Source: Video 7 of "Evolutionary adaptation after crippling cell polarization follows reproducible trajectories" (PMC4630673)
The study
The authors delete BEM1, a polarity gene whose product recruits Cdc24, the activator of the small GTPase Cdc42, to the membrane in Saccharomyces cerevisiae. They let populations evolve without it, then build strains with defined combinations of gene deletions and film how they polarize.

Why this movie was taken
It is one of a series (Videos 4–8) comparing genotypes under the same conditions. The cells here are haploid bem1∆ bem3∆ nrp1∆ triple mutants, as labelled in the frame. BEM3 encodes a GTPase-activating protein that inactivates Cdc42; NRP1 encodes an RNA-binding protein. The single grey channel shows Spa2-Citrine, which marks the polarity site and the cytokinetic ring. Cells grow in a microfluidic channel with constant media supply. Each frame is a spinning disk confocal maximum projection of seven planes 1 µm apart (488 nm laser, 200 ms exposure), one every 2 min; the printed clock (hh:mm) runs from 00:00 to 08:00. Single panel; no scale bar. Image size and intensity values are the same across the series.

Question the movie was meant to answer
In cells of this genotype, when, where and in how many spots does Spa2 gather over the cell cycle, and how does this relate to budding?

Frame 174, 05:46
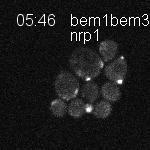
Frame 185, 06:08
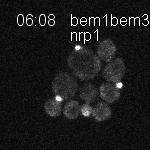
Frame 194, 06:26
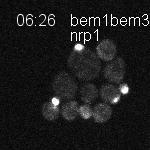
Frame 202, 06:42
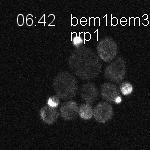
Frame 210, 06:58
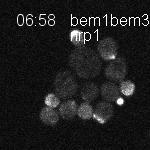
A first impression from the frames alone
Polarity sites jump between opposite poles, and all three first-time daughters finally bud away from their birth site: a bipolar-like pattern in haploids. Seen: the largest cell abandons foci near its recent neck and lower cortex, and a focus appears at the opposite pole (about 06:02-06:04). Its youngest daughter focuses Spa2 toward its birth-site end, then loses that to a focus at the far pole (07:04-07:14). The right neighbour holds foci at both ends for about 14 min. The three daughters that bud all do so on cortex roughly opposite the old neck, whereas the central cell and left mother rebud beside old necks. Established: haploids normally bud axially; distal-first daughters resemble the bipolar programme, and some laboratory backgrounds (for example with defective BUD4) bud bipolarly as haploids. Inference: the jumps may be a contest between two landmark-marked poles, with weak feedback letting either win, rather than free wandering. The notes treated weak landmarks, negative feedback and outward budding separately, and did not consider competition between proximal and distal landmarks.

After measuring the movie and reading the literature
Yeast polarity spots switch between far-apart sites
In one movie of mutant yeast, the polarity spot leaves one side of a cell and reappears far away (2 cells), and 3 of 3 young cells first bud on the side away from their birth site; but 2 of 4 scored wild-type daughters do this too, all strains carry the W303 version of a bud-site gene, and a fight between two marked poles was not tested.

First, what could not be tested: no landmark mutant, bud-scar stain or BUD4-repaired strain exists in these data, so no cause can be assigned. The genotype comparison is also without power (3 of 3 versus 2 of 4 in wild type, p = 0.29).

A yeast cell must choose one place to bud. Haploids normally choose next to the last division scar; diploid daughters choose the opposite end. The first reader saw Spa2 foci in haploid bem1 bem3 nrp1 cells jump between opposite poles, three daughters bud away from their birth site, and proposed a contest between two marked poles.

Relocation is real in two cells. In the largest cell the neck-side and lower foci fade and a top focus appears at frame 182. In its daughter a lower focus gives way to an upper one, both present at frames 214 and 216. A third cell keeps two foci about 135 degrees apart for about 20 minutes, then drops one. No frames are spliced.

'Opposite poles' is too strong. The largest cell's new site is about 110 degrees from its latest neck, and the daughter's lost focus is 50-90 degrees from its birth ring. First buds lie 176, 128 and 145 degrees from birth: 3 of 3 beyond 90 degrees, 1 of 3 nearly opposite. One of the three came from a lateral focus. Four of five mother rebuds lie 15-34 degrees from the last neck.

The pattern is not peculiar to this genotype. First buds beyond 90 degrees occur in 2 of 4 wild-type, 1 of 1 bem1, 1 of 1 bem1 bem3 and 1 of 3 quadruple daughters (births inferred). Pooled, 7 of 9 best-timed daughters exceed 90 degrees (p = 0.09) and 8 of 12 overall (p = 0.19), so chance is not excluded. All three daughters here bud within 40 degrees of outward, confounding free space with the distal pole; two wild-type daughters bud the other way.

The imaged strains, wild type included, are BUD4-w303. That this allele weakens axial budding is general knowledge; I found no open paper stating it.

The paper reports spots that reappear elsewhere in wild-type daughters and compete in mutants; Figure 4 plots no positions. The two-pole contest is already described for diploid daughters. What is left is a small haploid example. The likeliest account, inferred, is ordinary bud-site choice in this background, made visible by slow, multi-spot polarization.

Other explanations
(1) Competition between proximal and distal landmarks, as first proposed: about 15%. Needed tests (rsr1, bud8/bud9, scar stain, Cdc42-GTP reporter) not available. For: two sites coexist in R (about 20 min) and AD2 (frames 214, 216); precedent in diploid daughters. Against: A's new site is about 110 deg from the last neck; AD2's losing focus is 50-90 deg from its birth ring; CD1 does not swap poles.
(2) Free space or contact geometry: about 10% alone, likely a contributor. For: 3 of 3 buds point within 29-40 deg of outward; lost foci of A and AD2 face neighbours. Against: 2 of 4 WT first buds point 103-135 deg away from outward.
(3) Random re-placement, perhaps with exclusion of the old division site: about 15%. For: 7 of 9 best-timed daughters exceed 90 deg (one-sided p = 0.09), 8 of 12 including inferred births (p = 0.19), so chance is not excluded. Against: for the three daughters here alone, uniform 2-D angles give p about 0.024, but that threshold was chosen after seeing the data; R seems to reuse two sites.
(4) Artefact: unlikely; onset and loss are far above noise and no frames are spliced. Projection can bias angles.

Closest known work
Nearest, opened: PMC3577668 (passages): diploid daughters polarize Cdc42-GTP at the division site, then at the distal pole (100%, n = 15), some show both poles, and the model lets the poles compete. Same: change of side, transient coexistence, competition idea. Different: diploid, BEM1 present, Cdc42-GTP reporter, strong bipolar landmarks. Left as new: only a description of Spa2 doing something similar in a few haploid bem1 bem3 nrp1 cells, without landmark evidence.
PMC7328677 (passages): review of axial/bipolar rules, Bud4, inhibition at old division sites.
PMC4728132 and PMC3582507 (abstracts only): competition between clusters; Gps1 and inhibition of premature Cdc42 activation.
PMC5697893 (passages): axial and bipolar rules in a colony model.
PMC8496219 (opened): no match for BUD4, so no support for the allele's effect.

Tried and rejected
My earlier draft miscounted the pooled daughters as 6 of 9 beyond 90 deg; recounted, it is 7 of 9. Watershed merged touching cells; circle fits locked onto neighbours for small or elongated cells (spot at 1.4-1.9 radii in some entries of), so daughter angles were redone by hand. First ROI boxes missed A's top and R's upper focus; corrected in a check. Genotype comparison has no power (p = 0.29). Searches for a paper on the W303 BUD4 truncation and its budding pattern failed.

